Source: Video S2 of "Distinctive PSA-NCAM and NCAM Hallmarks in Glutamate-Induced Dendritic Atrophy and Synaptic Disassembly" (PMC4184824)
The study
The authors expose rat hippocampal neurons, grown in culture for 12–13 days, to a low dose of glutamate (5 µM) for 3 minutes, wash it off, and study over the following hours the dendrites, synaptic markers and NCAM/PSA-NCAM, in fixed and in living cells.

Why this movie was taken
It is the glutamate-treated half of a pair; Video S1 is the untreated control. Neurons were loaded with CellTracker Green CMFDA, a dye that fills the cytoplasm, 30 min before glutamate, so brightness shows cell bodies and neurites (displayed in grey), not a particular protein. Single panel; single confocal optical sections through the plane of the neurites, 60× objective with 1.7 zoom, at 37°C and 5% CO2. Imaging started 2 h after glutamate, one image every 5 min for 3 h; the printed clock, 2 h to 5 h, appears to count time since glutamate. No scale bar is visible in the frames supplied.

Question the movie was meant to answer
Do the neurites of living neurons change in length or shape in the hours after a brief glutamate exposure, and if so, when and how?

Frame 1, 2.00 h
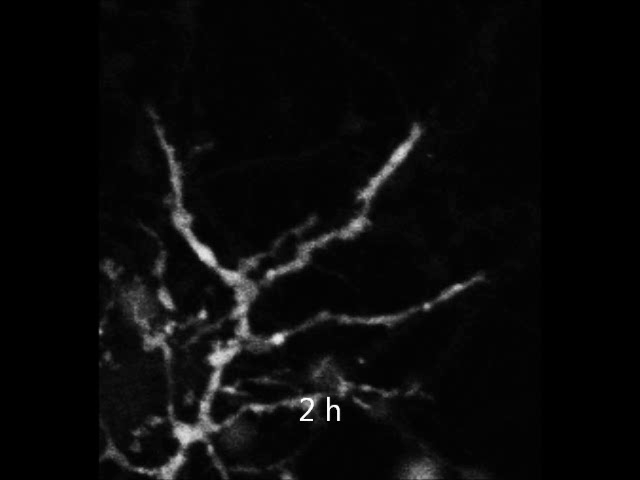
A cultured hippocampal neuron, 12-13 days old, spreads a branched arbor of tapering neurites that look like dendrites, the processes that receive most excitatory synapses. Microtubules normally hold such branches out, actin shapes their tips and small protrusions, and adhesion molecules including NCAM anchor them to neighbours and substrate; polysialic acid on NCAM loosens that grip. Glutamate opens AMPA and NMDA receptors, and in other work excess calcium entry through NMDA receptors activates proteases such as calpain and destabilises the cytoskeleton. The pulse lasted only 3 minutes, so the experiment asks whether it sets off a slower remodelling that continues after washout.

At 2 h the arbor is still extended and apparently continuous. A thick trunk rises from a bright junction, probably at or near the cell body, and divides into several long branches. They retain CellTracker, so their membranes are probably intact and the neuron has not lysed. Calibre is uneven, with swellings along the trunk and branches and a bright bead at the base of the long side branch. These could be early glutamate-induced varicosities, but ordinary cultured dendrites are also irregular, and without a pre-glutamate image I can't tell. Apparent gaps and tips may simply be where a neurite leaves the optical section.

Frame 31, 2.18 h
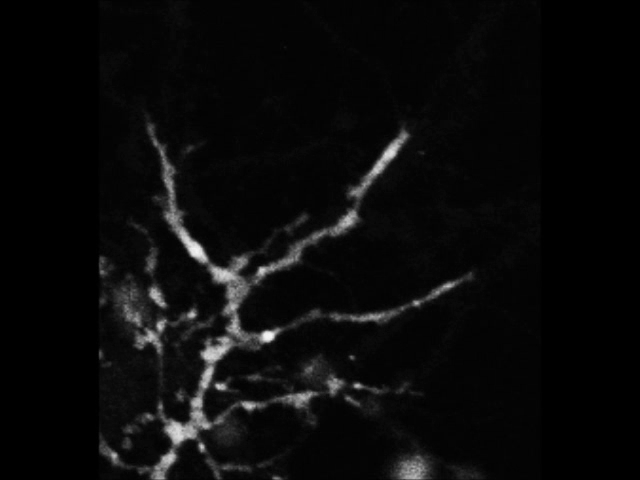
The neuron is keeping its arbor largely intact: over these ten or so minutes every major branch, fork and swelling persists in the same arrangement, and the sideways displacement shared by the whole field is stage drift, not neurite movement. Measured against their own kinks, the two upper branches look slightly shorter at their tips, while the long side branch keeps nearly all its length. That could be the first withdrawal of dendrite ends, where a local loss of microtubule support or adhesion would let cortical tension pull the tip back. The tips could equally have tilted out of the optical section, so I would call retraction only if it continues.

The trunk swellings and the bead at the base of the side branch also persist, so they are not momentary bulges; the bead's slightly greater brightness could reflect focus. No branch breaks up or visibly loses dye, which argues against rapid excitotoxic collapse.

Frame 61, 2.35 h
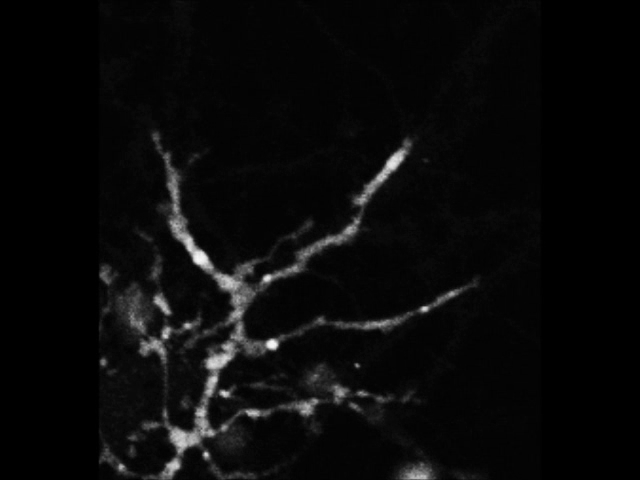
The neuron now shows early signs of local remodelling without losing its overall arbor. Relative to its own kinks and after allowing for drift, the upper left branch has shortened further at its thin tip; the other upper branch has barely shortened, and the long side branch has held its length. That uneven pattern strengthens the case for local retraction over a uniform response, although a single tip could still have left the optical section.

Cytoplasm also looks more gathered into discrete beads. The swelling on the left branch, the bead at the base of the side branch and smaller spots on both right-hand branches are rounder and stand out more sharply. Such beading could arise where microtubules weaken and membrane tension pushes cytoplasm into varicosities, or where organelles and cargo collect; sharper focus could exaggerate it. The connecting shafts remain, so this is not fragmentation, and without the control I can't attribute it to glutamate.

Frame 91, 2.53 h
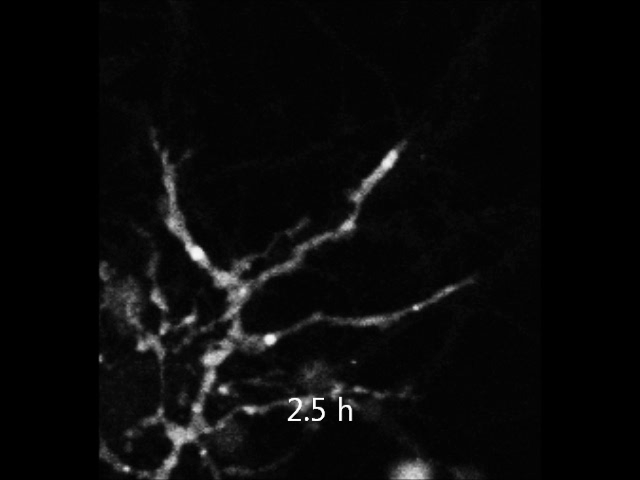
The neuron is redistributing material inside its neurites more than withdrawing them. The small bead at the base of the upper right branch is gone, leaving a smooth shaft, while a new bright spot sits in the fork closer to the trunk. On the long side branch, the small distal bead has also shifted slightly toward the base after allowing for drift. The simplest reading is that some beads are mobile packets, probably organelles or cytoplasm carried along microtubules or pushed by membrane tension. With images minutes apart, one bead dispersing and another forming or entering focus would look the same. The larger swelling on the left branch and the bead at the side branch's base stayed put, so they are more likely fixed varicosities.

The upper left branch did not shorten further, which weakens my earlier case for progressive retraction there. The upper right tip is thinner and perhaps slightly shorter, and the lower trunk looks narrower, though focus could explain both. All main shafts remain connected.

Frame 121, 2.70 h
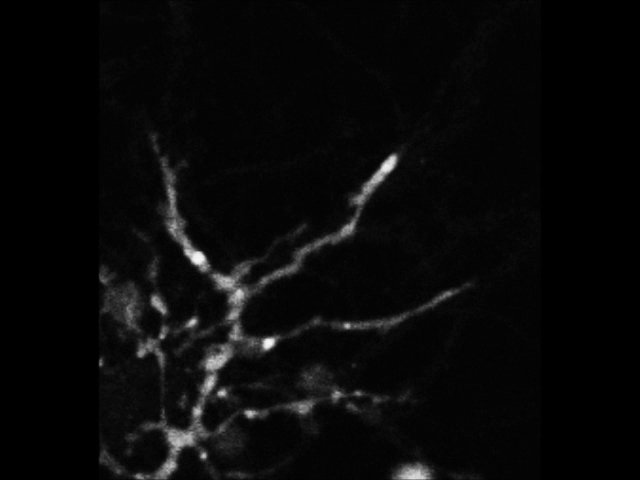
The neuron is still moving material within its long side branch while the branch itself holds its length. The small distal bead has disappeared from its earlier place and a similar one now sits much closer to the base, just beyond the first bend. This continues the earlier inward shift, so one packet travelling toward the cell body, perhaps an organelle carried by dynein, is the likeliest reading. One bead dispersing as another forms remains possible. The shaft stays continuous, so such transport would not require damage. The larger beads on the left branch and at the side branch's base remain anchored.

The upper right branch has lost most of its thin tip and now ends bluntly in a bright, thick segment. Actin-driven withdrawal into the shaft could do this, but so could a tip leaving the optical section. The left branch's fine side twig has also faded. Retraction, if real, is confined to the finest ends.

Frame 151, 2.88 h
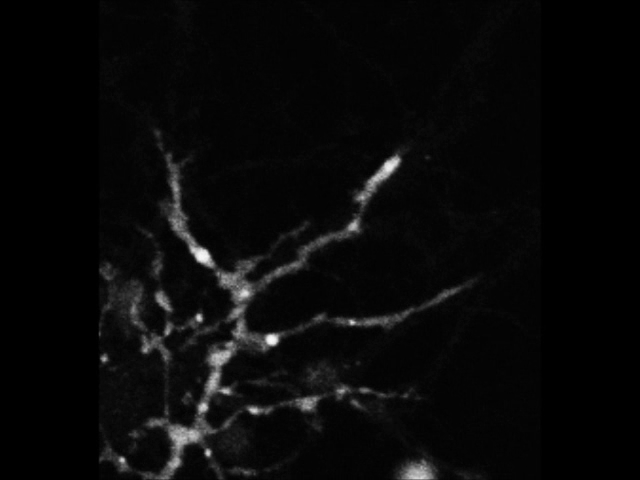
The neuron holds its arbor steady over this interval, and retraction so far stays confined to the ends of the two upper branches. After allowing for drift, the left and long side branches keep their lengths, but the left branch has not regained the outermost tenth or so that it lost in the first half hour. Its fine side twig is visible again, so I was probably wrong to count that fading as possible withdrawal; the twig may simply have left the optical section, or regrown. The upper right branch still ends in a blunt, thick segment, at most slightly shorter than ten minutes ago but about a tenth shorter than at 2 h.

The small packet on the long side branch has paused, keeping its distance from the first bend. Stop-and-go movement fits motor-driven cargo, though a bead lodged in the shaft would look the same. The bead at that branch's base has rounded up, while the left branch's swelling has become more spindle-shaped, so these varicosities reshape in place, perhaps as membrane tension and local cytoskeletal support shift.

A bead beside the lower trunk now appears joined to it by a short stalk, probably a small protrusion brought into focus rather than new growth.

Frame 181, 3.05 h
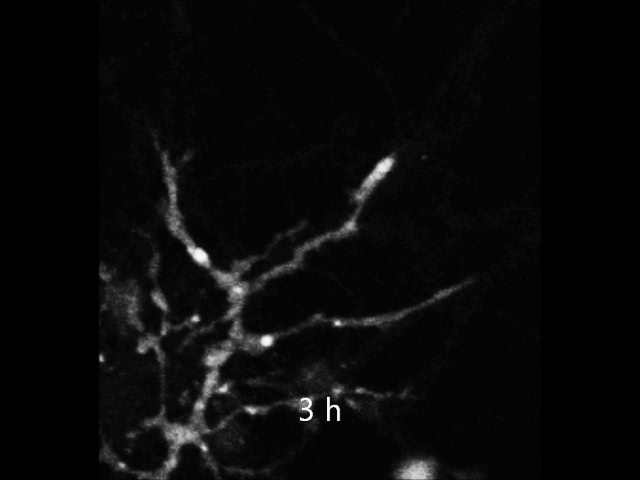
The neuron is again moving material toward the cell body along its long side branch, while branch lengths change little over these ten minutes. The small packet has left its resting place and now sits about 40% closer to the first bend. The bend and the large basal bead moved little apart from drift, so the packet slid within the branch. This restart after a pause strengthens the case for stop-and-go cargo, perhaps carried by dynein, and weakens the idea of a bead lodged in the shaft. If motors are involved, their microtubule track still works there.

The large varicosities on the left branch and at the side branch's base hold their places. The upper right branch keeps its blunt end and is at most 1-3% shorter in this step, but its small losses have added up: an hour into the recording its visible reach is about 12% less than at 2 h, and the bright cytoplasm at its end has moved inward along the branch with it. That favours slow withdrawal over a tip merely tilting out of the optical section. The trunk looks slightly slimmer and its lower bead less distinct, which a small focus change could explain. Nothing here suggests fragmentation.

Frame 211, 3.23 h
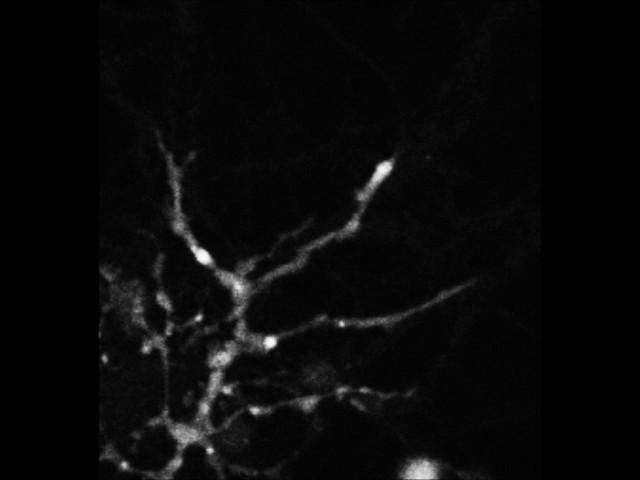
The neuron is reshaping cytoplasm within its upper right branch as that branch goes on shortening slowly. The evenly thick terminal segment has become a club, fullest at its tip, and the narrow neck behind it has widened. The tip and the densest cytoplasm behind it have both moved inward a little, by 2-3% of the branch, a small step that extends the run of losses since 2 h to about 13%. Cytoplasm probably piles up as cortical tension draws the end in, or where local cytoskeletal support gives way; a tilt alone would not move the dense material along the shaft.

The bright spot in the main fork has blurred into the surrounding cytoplasm, so that material has probably spread out or shifted focus. The packet on the long side branch keeps its distance from the bend, a second pause that fits stop-and-go transport without proving it. The large varicosities on the left branch and at the side branch's base remain anchored, and their connecting shafts are intact, so these beads are persisting without progressing to fragmentation.

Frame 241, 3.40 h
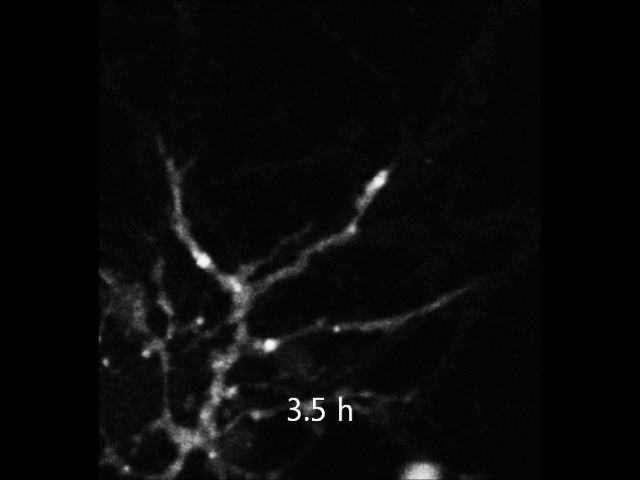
The neuron's upper right branch has taken its largest single step of retraction since the first hour while its neighbours mostly hold, which makes selective, progressive withdrawal the best reading by 3.4 h. With drift allowed for, its end is about 6% closer to the main fork, and about 18% closer than at 2 h; the kink behind it has also moved slightly inward and the terminal club has narrowed. A tilted tip alone would not readily shift the kink or the dense end, so tension along the shaft is probably drawing it in where adhesion or microtubule support has weakened. The left and long side branches keep nearly all their reach, though the left branch's end is now a faint thread.

The small packet on the long side branch has moved again, about a quarter closer to the bend, continuing its stepwise travel toward the cell body. At that branch's base, the shaft between trunk and fixed bead has thinned, and the upper trunk swelling has lost its rounded outline. Cytoplasm may be leaving these regions, but many fine neurites have dimmed too, so bleaching or a focus shift could contribute. The branches remain connected, without clear fragmentation.

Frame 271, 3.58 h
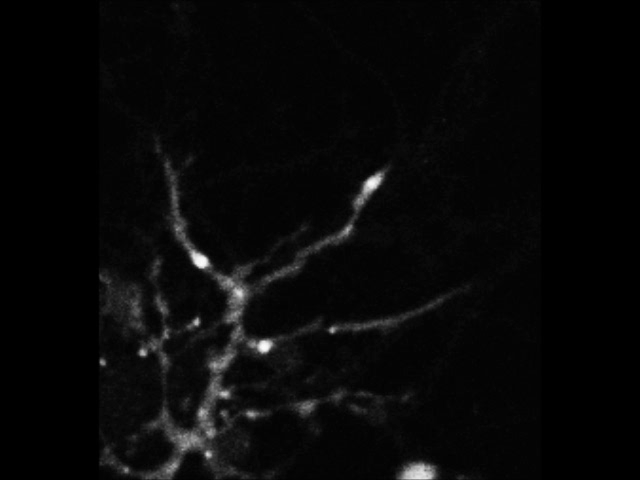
The neuron largely paused its upper right retraction over this interval while still rearranging cytoplasm inside the arbor. After allowing for drift, that branch keeps nearly all its length. Its terminal club has become spindle-shaped, with a fine thread leading beyond it, and the bead at the kink behind has spread into the shaft. Membrane tension acting against uneven cytoskeletal support could reshape a process this way. The thread also cautions that a blunt-looking tip need not be the true end.

The long side branch's outermost stretch is fading faster than its middle, so its end now tapers out; dye may be leaving the thinning tip, or the tip may be lifting out of the section.

In the main fork, a bright spot now sits closer to the trunk, either carried inward or replaced by another. The packet on the long side branch keeps its distance from the large basal bead, another pause. I earlier called this shaft continuous, but the link between packet and bend is now too faint to confirm: it may be thinned or out of focus. The outer segment still retains dye, so nothing shows dendrite death.

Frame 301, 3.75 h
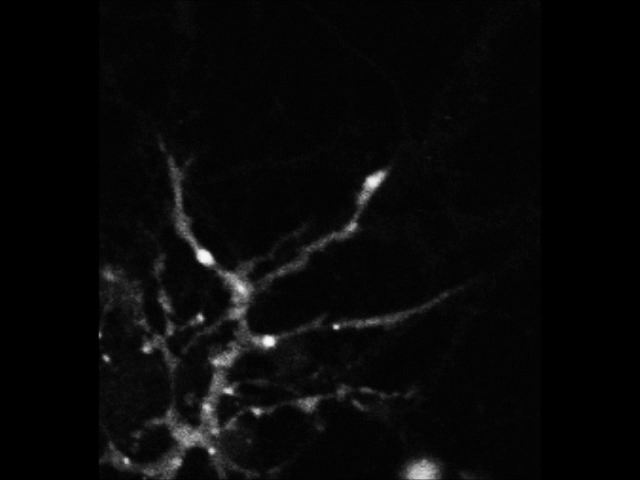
The neuron is now drawing in, or emptying, the far end of its long side branch: with drift allowed for, its visible reach has fallen by about 5% in ten minutes. The shaft's middle is if anything brighter than before, so overall dimming does not explain the loss, although the tip alone could have tilted away. The packet on this branch pauses again while becoming smaller and sharper. Several fine neurites beside the trunk have come into better focus, yet the link between packet and bend remains undetectable. That makes real thinning or a local break somewhat more plausible, though this stretch could still lie out of plane.

The upper right branch's kink and terminal swelling stay almost the same distance from the main fork, so retraction there is at most slight. The swelling has broadened again from a spindle, and the thread beyond it is shorter or fainter, too small a change to separate from tilt. In the fork, the compact bright spot has spread toward the left branch, so that material is probably dispersing. The trunk looks more segmented near the side branch, but it remains connected.

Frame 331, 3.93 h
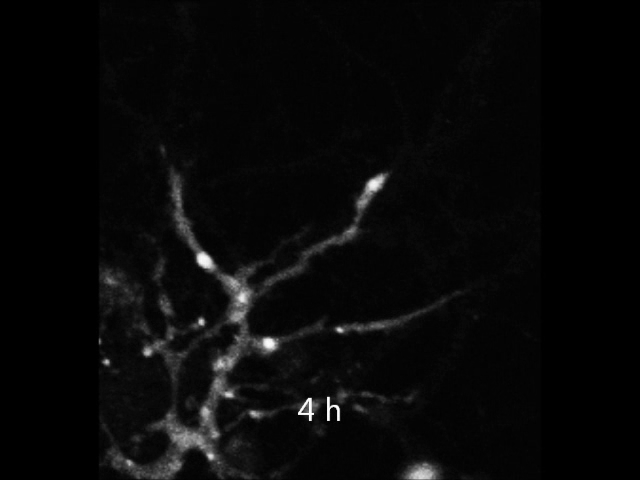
The neuron is now thinning one dendrite tip while its longer branches keep their length, about 4 h after glutamate. Beyond its anchored bead, the left branch has lost roughly 5% of its visible reach, its last stretch is almost detached from the shaft, and the side twig has faded again. Cytoplasm may be draining from the tip ahead of withdrawal, but this twig has faded and returned before, so a tilt out of the optical section is as likely. The upper right branch has not retracted further.

In the main fork, material I thought was dispersing is a compact spot again, slightly nearer the trunk, so it probably moves and regroups. The side-branch packet has stretched along the shaft and sits marginally farther from the bend, fitting a pause or brief reversal rather than steady inward transport.

A fine process from the trunk now appears to reach the neighbouring neurite, whose junction has a broader web. This could be local growth or contact, or an existing link coming into focus.

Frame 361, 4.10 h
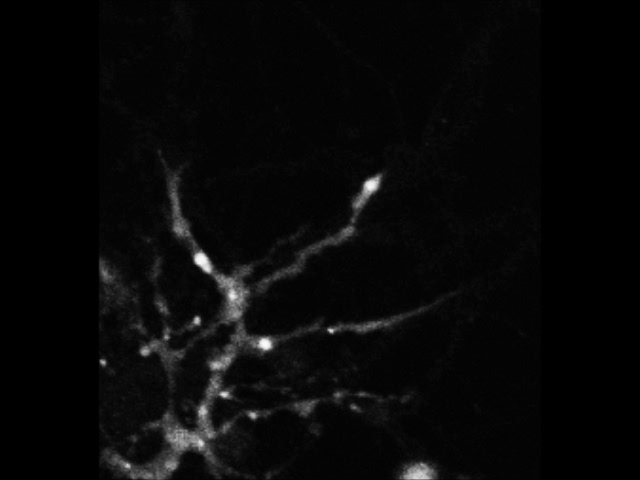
The neuron is probably withdrawing its left branch by way of a thinning thread. The faint terminal thread joins the shaft again, so the tip was not lost, but its end now sits a few percent closer to the fork than ten minutes ago and nearly a tenth closer than at 3.6 h, and the side twig is only a faint stub. That stepwise shift favours withdrawal over a tip simply tilting in and out of the optical section. The older swelling at this branch's bend stands out more sharply because the shaft between it and the anchored bead has thinned; the anchored bead has lengthened along the shaft. Cytoplasm is probably collecting where microtubule support is uneven.

On the long side branch, the packet lies about a third closer to the bend, which mostly undoes its outward shift of the previous interval. The outer segment's visible end has moved inward by a larger amount than the packet, so the end is drawing in or draining; the shaft may also be sliding under tension, rather than a motor carrying cargo alone. The fork's bright spot has moved toward the left branch, against a steady inward path. The upper right branch's neck looks pinched, but its swelling keeps its distance from the kink.

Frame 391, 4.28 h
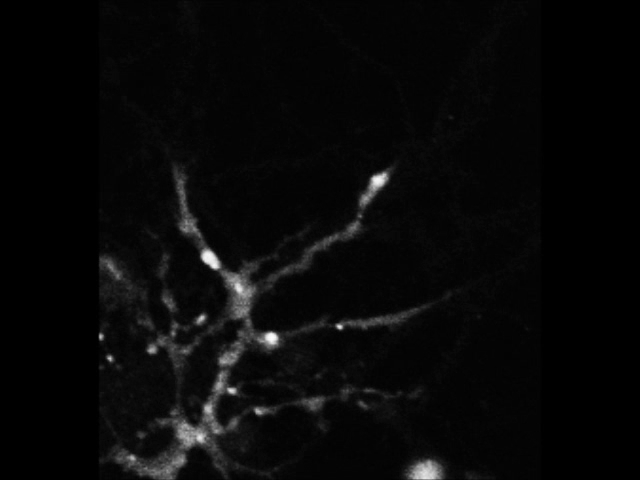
The neuron is beading further along its shafts while its left and side branches lose more of their ends. The upper trunk now has two sausage-like segments with a clearer waist between them, and the upper right branch's neck has thinned to a faint, beaded link. Narrowing between swellings could mean that microtubule support is giving way there and membrane tension is squeezing cytoplasm aside. The terminal swelling still keeps its distance from the kink, with a longer thread visible beyond it, so the pinch has not brought retraction.

The left branch's terminal thread has faded almost to background and its side twig is gone. Neighbouring fine processes are as bright as before, and the upper right branch's thread is clearer, so a general focus change does not explain this. After its stepwise thinning, withdrawal is now the likelier reading, though a local tilt remains possible. The long side branch's outermost end has also dimmed and looks shorter, but its packet keeps the same distance from the bend. That packet is pausing, and does not support my suggestion that the whole shaft is sliding inward.

The link between trunk and neighbouring neurite persists, which makes a real connection likelier, though not its recent growth.

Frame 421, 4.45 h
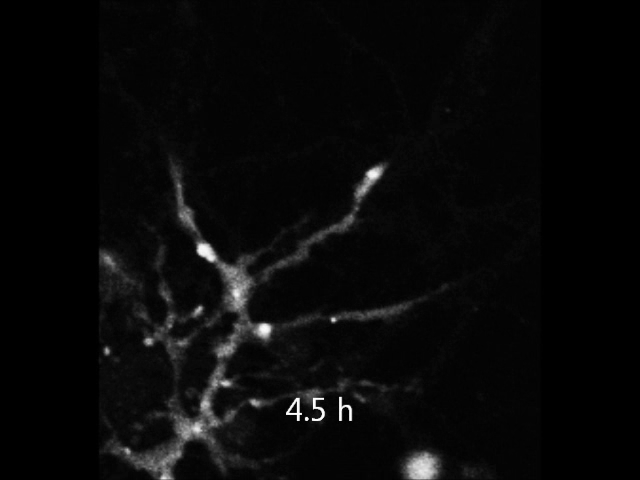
The neuron is shuttling material inside the main fork and straightening its long side branch, about 4.5 h after glutamate. The fork's bright spot has reversed and now lies clearly closer to the trunk, while the left branch's bead moved only with the drift. Back-and-forth travel fits motor-driven cargo, since dendritic microtubules are known to run in both orientations and dynein can carry dendritic cargo both ways (PMC10035078), though one spot dispersing as another came into focus would look the same.

On the side branch, the basal bead and the packet have both edged toward the trunk by a similar small amount, keeping the gap between them, and the shaft joining them is now traceable with a gentler bend. Bead and packet moving together on a straightening shaft suggests that the branch itself is being pulled taut and sliding, perhaps after an adhesion at the kink let go. The traceable link argues against the local break I considered earlier; this stretch was probably thin or out of plane.

The left branch's terminal thread has not returned. Its anchored bead has become two-lobed, so cytoplasm or organelles are probably rearranging within it. The upper right branch's neck remains narrow but connected, and its terminal swelling keeps its distance from the kink, so the pinch has led to neither severing nor further retraction.

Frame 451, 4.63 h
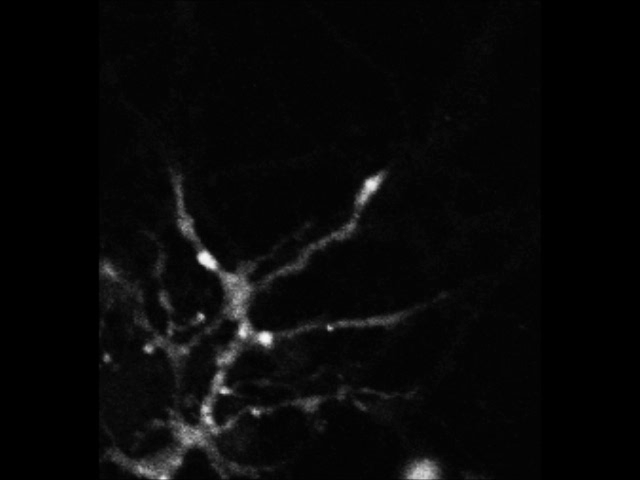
The neuron has probably sent the main fork's packet on toward the cell body, while its long side branch loses more of its far end. The bright spot has left the fork, and a similar one now sits where the trunk narrows beside the side branch's basal bead. That is its largest step so far, well beyond the drift, and fits motor-driven transport through a passable trunk, although one spot dispersing as another forms or comes into focus remains possible.

The side branch's visible reach has dropped by about a tenth, its outermost stretch now barely above background, while its middle keeps its brightness. That favours a tip that is draining or withdrawing over general dimming, though a tilt of the end is not excluded. The side-branch packet has restarted, moving slightly toward its base.

Within the upper right branch's terminal swelling, the densest material has shifted back toward the kink, making the swelling a spindle. The branch's visible end barely moved relative to that kink, so this is mainly internal redistribution. The left branch's two-lobed bead has merged back into one oval, so that split was transient. The lower trunk looks more beaded but stays connected, without fragmentation.

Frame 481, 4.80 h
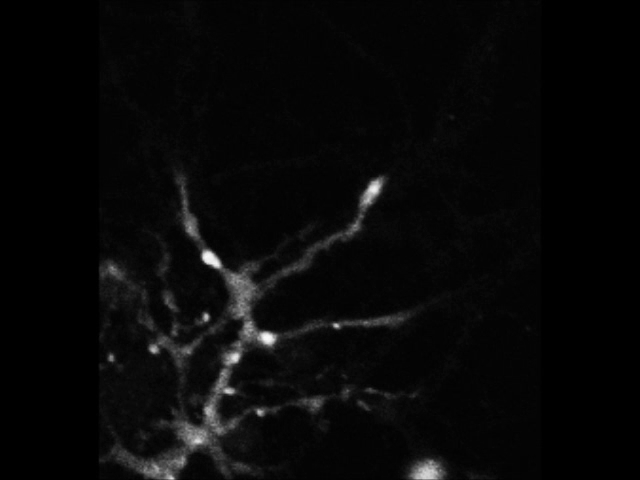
The neuron appears to be carrying the fork's packet farther down its trunk toward the probable cell body. The bright spot has left the narrowing beside the side branch's basal bead, where the shaft is now evenly filled, and a similar one sits just past that junction. With drift allowed for, this is a third successive inward position, which favours directed transport, probably by a microtubule motor such as dynein, over one spot dispersing while another forms. The lower trunk has also smoothed out, so the beading I noted there was transient or a focus effect.

The upper right branch has resumed its withdrawal. Its end swelling is shorter and more compact, with its visible tip about a tenth closer to a kink that hardly moved, a loss of about 3% of the branch. The swelling's dense core has shifted inward as well, so retraction is likelier than a tip leaving the optical section. The side branch's faint end has dimmed a little more. Its packet has slipped slightly back from the basal bead, a short reversal that fits stop-and-go cargo, and the left branch changes little and keeps its large bead.

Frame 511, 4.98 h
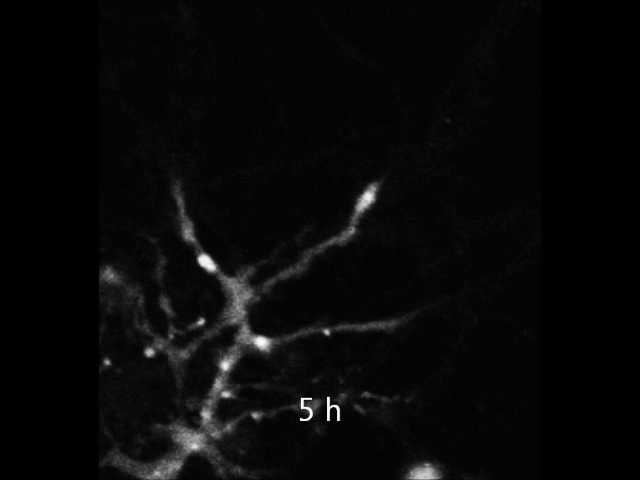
The neuron ends the recording with its main branches connected and dye-filled but shorter, still moving small packets inside them. The bright spot in the trunk has condensed into a tighter bead and, with drift allowed for, lies only slightly farther toward the probable cell body, so directed transport has slowed or paused. The packet on the long side branch has edged about 5% closer to its basal bead, which undoes its last outward slip and fits stop-and-go cargo on a usable microtubule track.

The upper right branch nearly keeps its kink-to-tip length while its end swelling slims, so the last withdrawal has held rather than reversed. Its base at the fork looks fainter, through thinning or focus. The left branch's visible end is slightly shorter still, and its terminal thread and side twig have now been missing for over half an hour, so that loss looks lasting.

By 5 h, then, this cell shows persistent varicosities and a real shortening of its arbor: about a quarter of the visible reach has gone from the upper right branch since 2 h, about a third from the left, and a quarter to a third from the side branch, without fragmentation. Whether glutamate caused this needs the untreated control.

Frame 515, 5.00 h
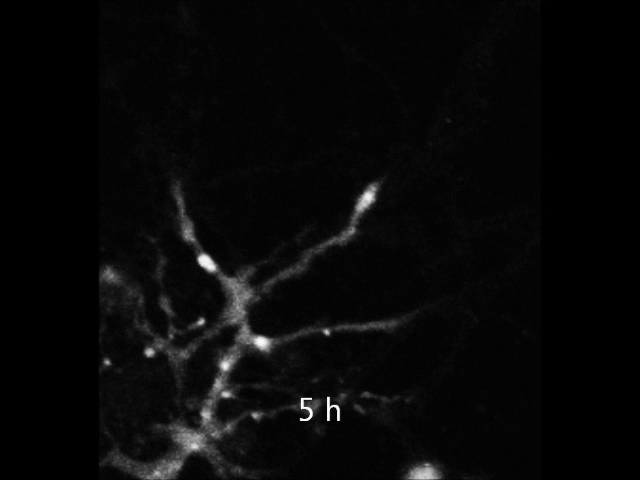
The neuron shows no change here. The printed clock still reads 5 h, and every branch, bead and packet matches the previous view, so this is almost certainly the same final time point, held on screen. The stillness therefore can't show that the packets have stopped or that the dendrites have stabilised.

The end state stands as described: the main branches remain connected and retain CellTracker three hours into the recording, with large varicosities on the left branch and at the base of the long side branch. The upper right branch still ends in a spindle-shaped swelling with a faint thread beyond it, so its true tip may lie farther out. Cytoskeletal weakening and membrane tension remain plausible causes of the swellings, but this cytoplasmic dye can't test them, nor reveal changes in NCAM or PSA-NCAM.

